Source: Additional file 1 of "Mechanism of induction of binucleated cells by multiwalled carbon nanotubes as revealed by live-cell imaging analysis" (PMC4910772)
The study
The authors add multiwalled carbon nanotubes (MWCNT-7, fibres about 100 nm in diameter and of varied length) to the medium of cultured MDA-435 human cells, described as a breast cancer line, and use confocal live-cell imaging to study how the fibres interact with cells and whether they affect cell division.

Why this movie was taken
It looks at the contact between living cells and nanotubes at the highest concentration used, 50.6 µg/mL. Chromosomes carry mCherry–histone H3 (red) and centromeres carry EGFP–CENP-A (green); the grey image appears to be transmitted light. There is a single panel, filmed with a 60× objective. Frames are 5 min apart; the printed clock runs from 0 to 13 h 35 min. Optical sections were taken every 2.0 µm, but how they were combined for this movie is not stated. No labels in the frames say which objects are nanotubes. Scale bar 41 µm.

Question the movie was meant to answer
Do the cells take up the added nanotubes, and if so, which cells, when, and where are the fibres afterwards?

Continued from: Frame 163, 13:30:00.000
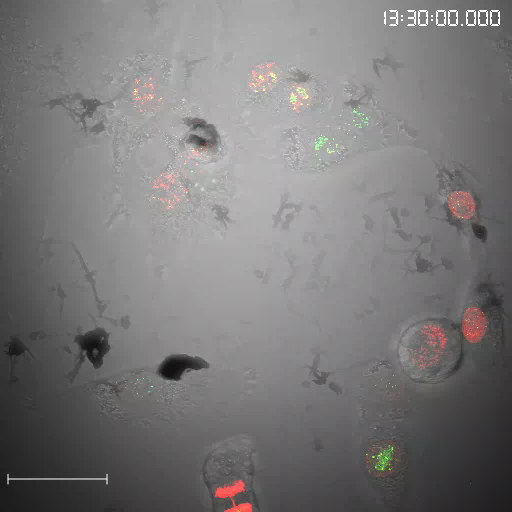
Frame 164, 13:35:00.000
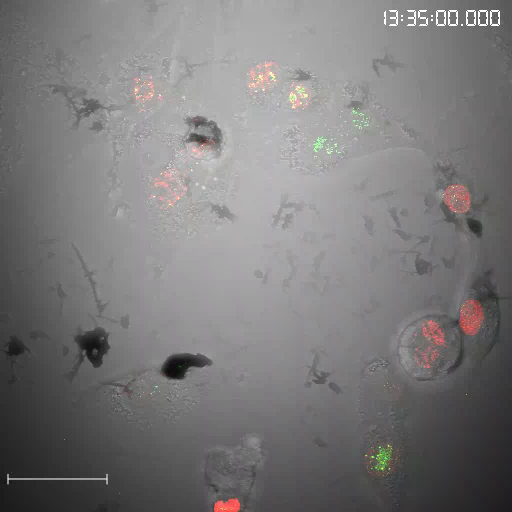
The round daughter keeps its fibres on or partly inside it at the end of the movie. They open from a curved mass into two dark bars joined along one side, overlying the cell next to its H3. Five more minutes of holding fits firm attachment or partial wrapping, but their continued rearrangement argues against a sealed compartment. The agglomerate drawn into one half of the suspected binucleate pair now abuts its CENP-A cluster, and the forked fibre still overlies the cell beside the largest clump; neither has a known depth.

Both right-side crawlers advance about 3 µm with their dark material. The upper one trails its compact clump. The largest clump shifts about 1–2 µm along its cell, uningested.

In the anaphase cell, the visible H3 mass moves about 6 µm and the far cortex blebs, probably through actomyosin contraction. Its sister has left view, so the bridge's fate is unknown. The large mitotic cell's H3 shows a clearer gap between two unequal patches, possibly early segregation or a split, misaligned array.

Cells thus bind and carry nanotubes here, and some bring them beside their nuclei; complete uptake remains unproven.

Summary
MDA-435 cells bind nanotube agglomerates at their surface, carry them by crawling and shape change, and bring some beside their nuclei, while many continue to divide. Early contacts vary: a branched rod meets and leaves a cell between 0:15 and 1:00, whereas an agglomerate stays at the large mitotic cell's margin and blebs from 1:45 to about 6:20. From about 4:35, fibres move with cells while pieces in open space mostly stay put, which suggests adhesion and traction, although one open-space clump also jumps after 6:25. Fibres touch both a round daughter and the spread cell beneath it from about 5:05; the link to the spread cell breaks by 7:00 and the daughter keeps them. A right-margin crawler tows its clump from 9:50. The largest agglomerate stays at one cell's margin throughout.

H3 shows anaphase by 1:50, 2:45 and 13:25. Two large round cells hold irregular, branched chromosome arrays for hours, probably because the spindle checkpoint delays anaphase.

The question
The movie answers partly. It supports attachment, transport and probably some inward movement, but does not prove uptake. Four cells are candidates. The small round daughter has fibres across its body at 8:40, 10:25, 12:30 and 13:35; these keep turning and sometimes protrude, favouring surface holding or partial wrapping. In the spread cell below it, a thin rod meets the nucleus at 7:25 and pivots around its margin past 8:30. In the cell beside the largest clump, a forked fibre tip stays beside the centromeres from 12:15 to the end. One daughter of the last divider draws an agglomerate from about 12 to 6 µm of its CENP-A cluster between 12:30 and 13:35, with granular cytoplasm left outside it. Human bronchial and mesothelial cells do take up multiwalled nanotubes into lysosomes within 24 h (PMC4450259), but beads on a cell surface are also carried toward the nucleus (PMC5299216). Without separate optical sections or a membrane marker, fibres inside, above and below a cell look alike, and small, unresolved fibres could have entered unseen.

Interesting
1. The large lower-right cell rounds by 10:25, condenses its chromosomes by 10:50 and keeps a branched or curved array to 13:30; two unequal H3 patches at 13:35 may be early segregation. Its size suggests polyploidy with extra spindle poles. The delay is clear, the multipolar spindle only plausible. Centrosome and tubulin markers, with untreated controls, would test this.

2. The last divider's daughters, joined by a narrow bridge at 3:10, share one contour around two CENP-A clusters by 6:35. The clusters then move from about 12 µm apart at 7:00 to 20 µm by 12:25, and one gains its own curved margin, so overlapping daughters now seem likelier than failed cytokinesis. My confidence in a binucleate cell is low; membrane and midbody markers would decide.

3. The fibre-bearing daughter stays compact after its probable sister spreads by 5:20. Fibres could impede its adhesion, or it could be unhealthy or resting on another cell. The difference is fairly clear, its cause unknown. Compare fibre-bearing and fibre-free sisters, using viability and focal-adhesion markers.

